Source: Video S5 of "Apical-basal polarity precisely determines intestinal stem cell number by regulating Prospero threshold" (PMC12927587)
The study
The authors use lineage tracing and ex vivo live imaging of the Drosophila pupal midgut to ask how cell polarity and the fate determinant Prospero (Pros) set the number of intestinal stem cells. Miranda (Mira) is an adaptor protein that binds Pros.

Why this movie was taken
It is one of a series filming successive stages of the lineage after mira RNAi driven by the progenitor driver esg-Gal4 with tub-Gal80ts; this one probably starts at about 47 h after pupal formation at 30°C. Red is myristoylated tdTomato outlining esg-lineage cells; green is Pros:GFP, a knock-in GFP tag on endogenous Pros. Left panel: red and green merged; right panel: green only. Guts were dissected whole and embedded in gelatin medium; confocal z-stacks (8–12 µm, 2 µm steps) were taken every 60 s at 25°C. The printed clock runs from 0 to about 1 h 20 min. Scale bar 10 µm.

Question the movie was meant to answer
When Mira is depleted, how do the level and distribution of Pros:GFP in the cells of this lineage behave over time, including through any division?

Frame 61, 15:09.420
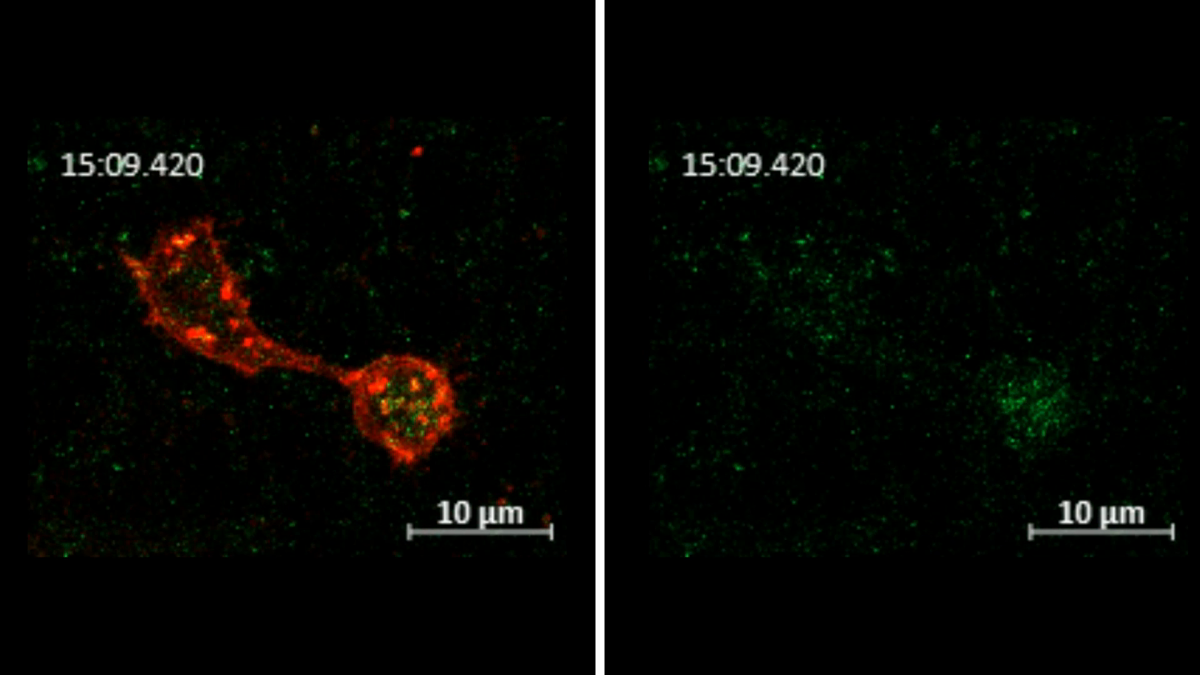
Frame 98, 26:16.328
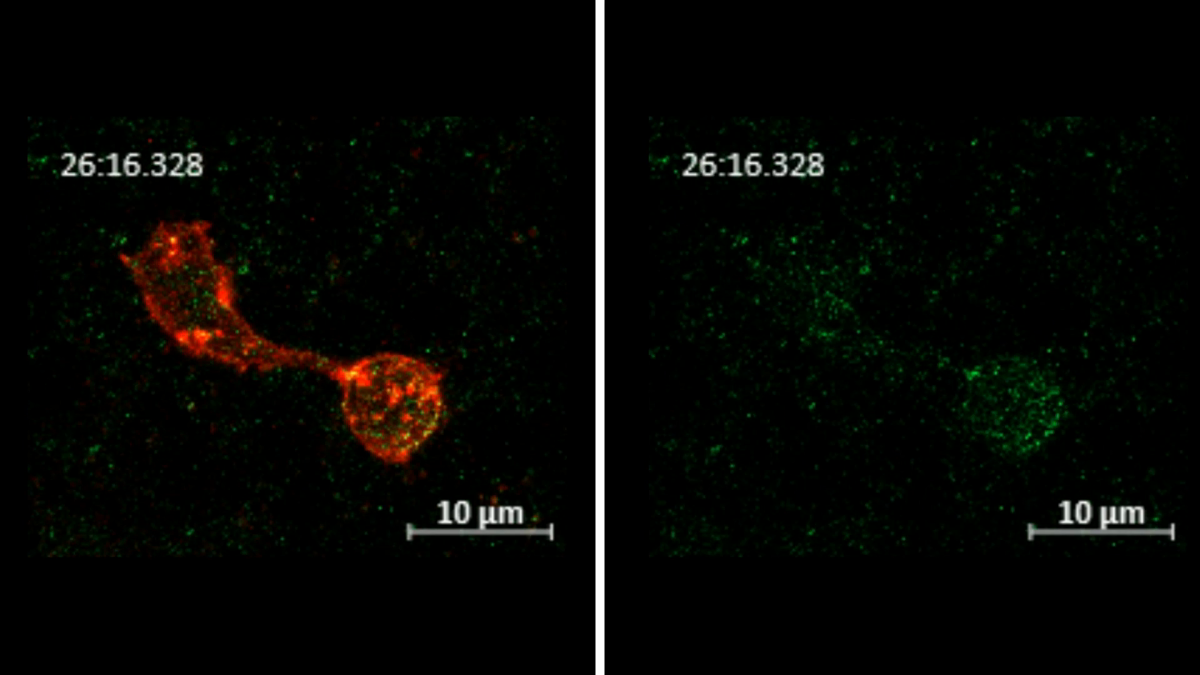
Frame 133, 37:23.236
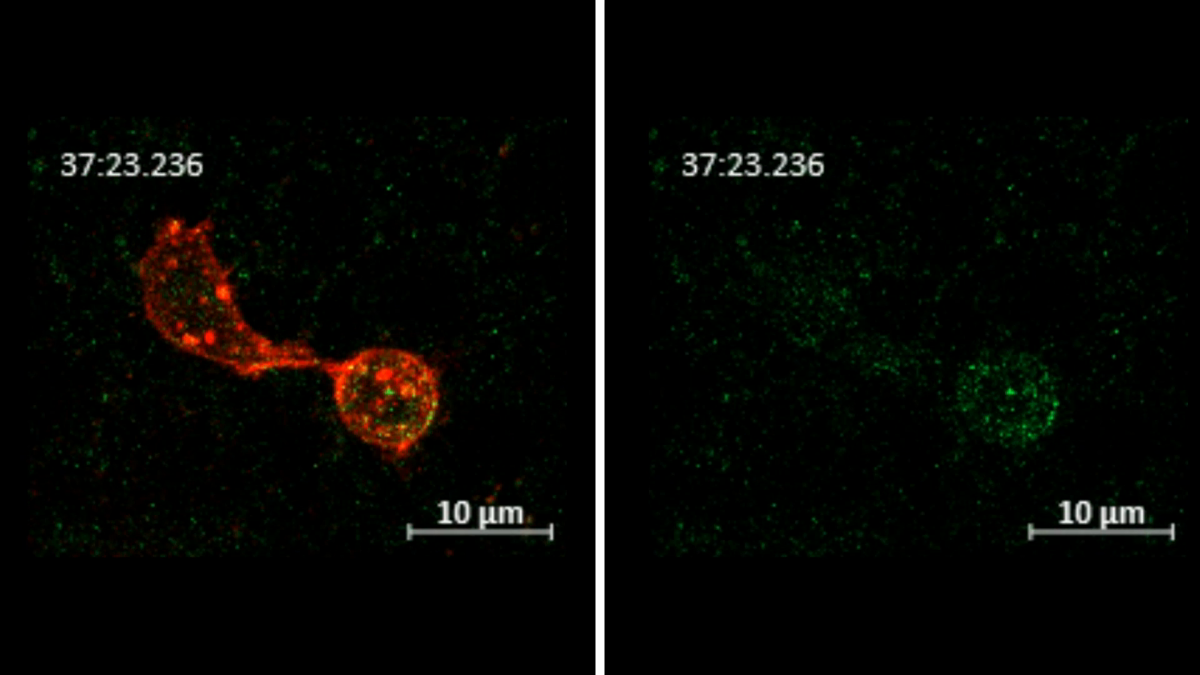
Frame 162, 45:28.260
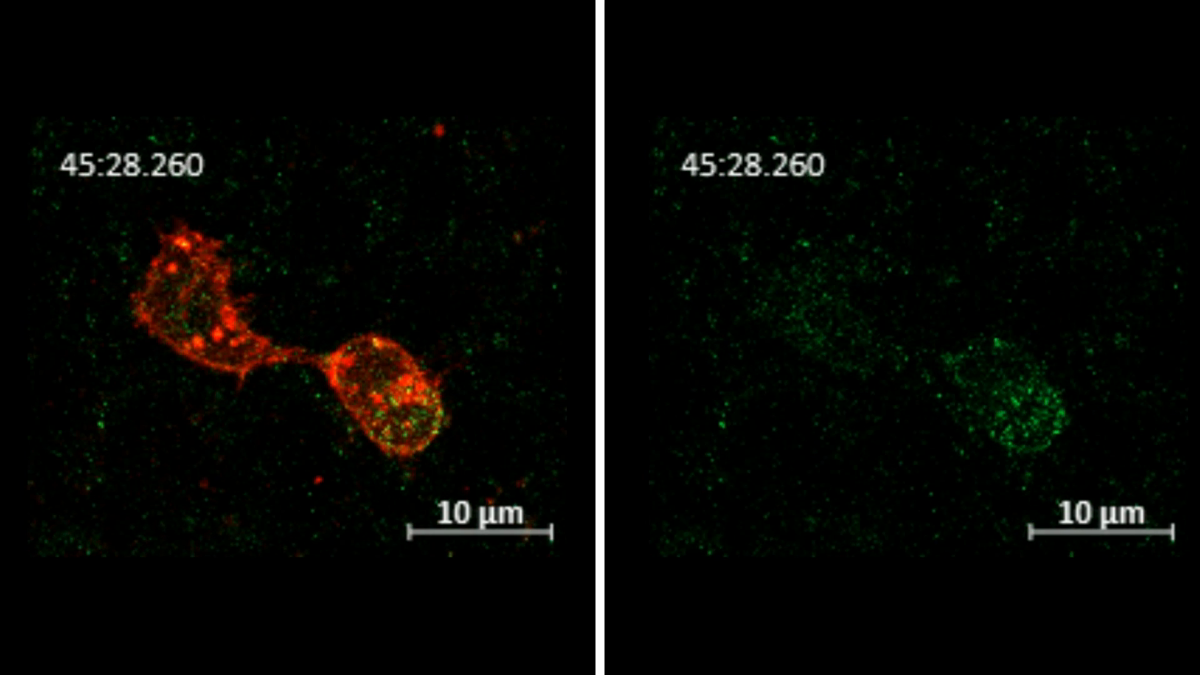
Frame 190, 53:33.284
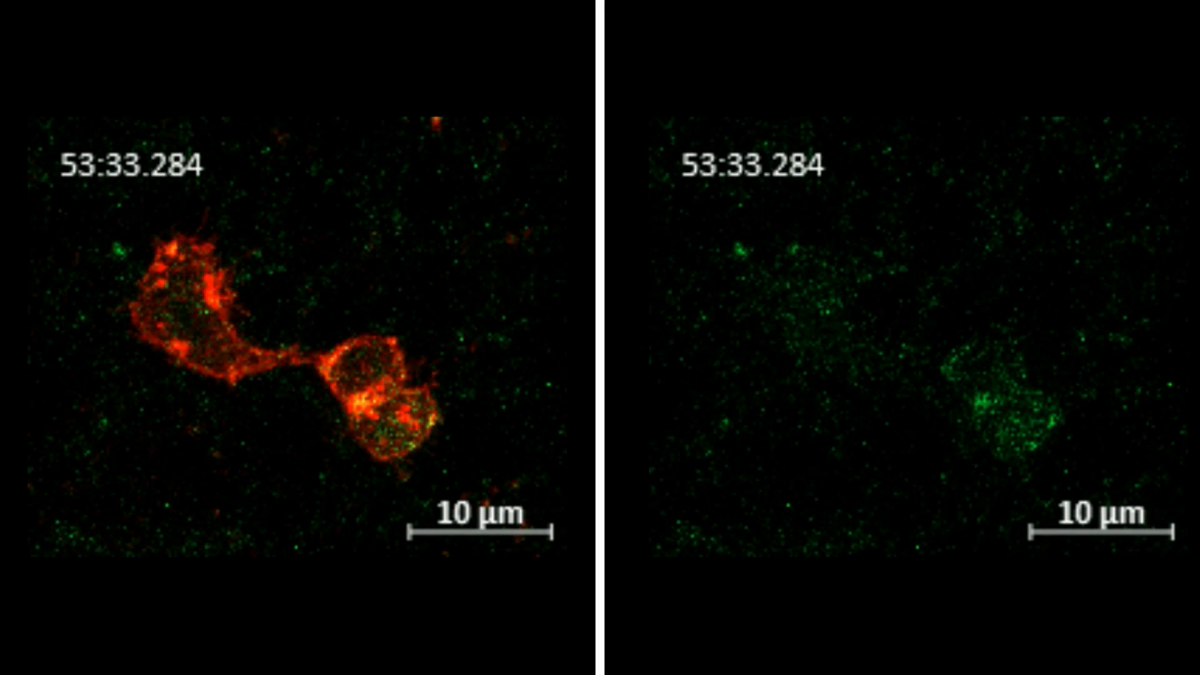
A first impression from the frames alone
Pros stays polarised and is inherited unequally despite mira RNAi. Seen: after Pros:GFP disperses at about 17-20 min, a thin, broken arc appears on the cortex away from the strand and stays on that side until division. The daughter formed from that side gets a little over twice its sister's signal (earlier notes). Established: Mira tethers Pros to the mitotic cortex in neural lineages, so strong Mira loss would predict diffuse Pros and near-equal sharing. Inference: either residual Mira is enough, or the pupal midgut has a second, Mira-independent way to bias Pros. The weak, granular arc over a large diffuse pool looks like partial tethering. One division with no matched control cannot separate these.

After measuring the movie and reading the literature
Prospero lopsided before division in one Miranda-knockdown cell
In one fly gut cell with Miranda knocked down, the fate protein Prospero already leaned to one side for at least 20 minutes before division and that side's daughter got about twice as much, but a second knockdown cell did not clearly show the early lean.

Miranda tethers Prospero to one side of a dividing precursor, so strong loss should release Prospero and let the daughters share it. Two limits come first. The early lean described here is clear in 1 of 2 asymmetric mira RNAi divisions, and no movie images Miranda, so the cause is untested.

What is seen. In this ISC-like cell, Prospero fills the rounded cell from about 20 min, with a weak broken arc away from the membrane strand. Cortical green is higher on the side of the future Prospero-rich daughter in 25 of 25 time points (median 1.36); membrane red is not (0.92). The far side peaks at the rim, but the interior also leans, so this is not a clean crescent. From the first split frame, equal-area daughters differ 2.02-fold in green and 0.98 in red. The ratio dips to 1.17 at 54 min, when a bright interface lies on the split, then recovers to 1.4-2.1.

How other cells compare, one cell each. Mothers with Miranda lean more strongly: 2.13 in a control pISC and 2.60 in a Notch RNAi ISCP. The other asymmetric mira RNAi cell (S4) leans only 1.10 along its daughter axis, though its daughters differ 1.52-fold. Symmetric mira RNAi EMC daughters are even (1.04). In aPKC RNAi the mother does not lean towards the richer daughter (0.92), yet the daughters differ 1.36-fold. An early lean is therefore not required for some later inequality, and a steady weak direction about a cell's own axis occurs in these controls too.

What the paper has. It shows and plots this division (Fig. 3K,M), reports unequal daughters, and finds 74 against 174 in fixed pairs (Fig. 4J). It says Prospero was even before telophase. Its fixed mira RNAi mitoses look diffuse (Figs 4, S4F, S5H). My measurement qualifies that sentence for one filmed cell; it does not overturn it.

What is inferred. Residual Miranda is the simplest reading (about 50%): cortical contrast is mostly lost, what remains lies where Miranda would put it, and I found no measurement of Miranda left by the RNAi. Against it, S4 fits poorly, and early null clones give the same lineage, although they were scored for fate. A Miranda-independent cue, exclusion by internal membranes, or chance asymmetry of one cell remain possible.

The deciding test is Prospero:GFP with Miranda staining, summed through z, in many mitotic mira RNAi and null cells. The nearest opened work in neuroblasts, PMC5783611, shows cortical Prospero depending on Miranda, so a weak remnant after knockdown would be an ordinary result.

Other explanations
1. Mira-independent bias of Pros before division (about 22%). For: null clones still make binary fates; the lean extends into the cell interior; aPKC remains apical in mira RNAi pISCs and ISC-like cells (Fig. S5F, n=8 and 8). Against: no factor known; S4 weak. Untested.
2. Spindle or endomembrane keeps Pros off the near side (about 13%). For: inner bias; a mostly diffuse pool. Against: rim peak on the far side; red nearly even. No spindle or ER marker, so untested.
3. Tilt, thickness, bleed-through, uneven background, chance asymmetry of one cell (about 10%). Against: red ratio 0.92; equal-area daughters differ 2.02 in green and 0.98 in red. For: one cell, projection only; off-axis biases occur in other movies.
4. Unequal synthesis, decay or nuclear uptake after division (about 5% for the first inequality; plausible for later change). Against: ratio 2.25 in the first split frame. For: total green changes later, and fixed aPKC RNAi pairs reach 50 against 141 (Fig. S5R) despite even cortical Pros in the mother.

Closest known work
PMC12927587 (source, opened): same cell, unequal daughters plotted; calls Pros even before telophase. What is left as new is a weak early lean in this one cell.
PMC10701448 (opened, passages): same group's protocol; basal Pros::GFP in ordinary pupal ISC division; no mira knockdown in passages read.
PMC5783611 (opened, passages): neuroblasts; in a mira-L44 clone, interphase cortical Pros is strongly reduced and Pros accumulates in the nucleus. Same adaptor dependence; different tissue and cell-cycle stage.
PMC1523195 (not opened; abstract seen): basal Mira and Pros in neuroblasts.
Six searches showed no report of polarised Pros persisting after mira knockdown in the gut.

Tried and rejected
- 'The early lean repeats in S4' (my first draft): withdrawn. Along the S4 daughter axis the ratio is 1.10, red 1.00; the 1.52-1.61 was off-axis. S4 is dim and beside bright tissue.
- 'Absent, no steady axis, in aPKC RNAi': narrowed. A weak steady off-axis direction exists there and in the EMC.
- EMC mother ratio along the daughter axis in a check (1.05) discarded: daughter directions flip sign, so the averaged axis is meaningless. EMC daughters are 1.04 (1.01-1.11, 5 time points), a valid even-sharing control.
- First daughter measure (neck split, a check, 2.15-3.0) replaced: areas were unequal at first and the cut wandered. The equal-area split gives 2.02.
- First cross-movie run used boxes that cut off three cells; those values were discarded and redone. A check returned nothing; rerun as a check.

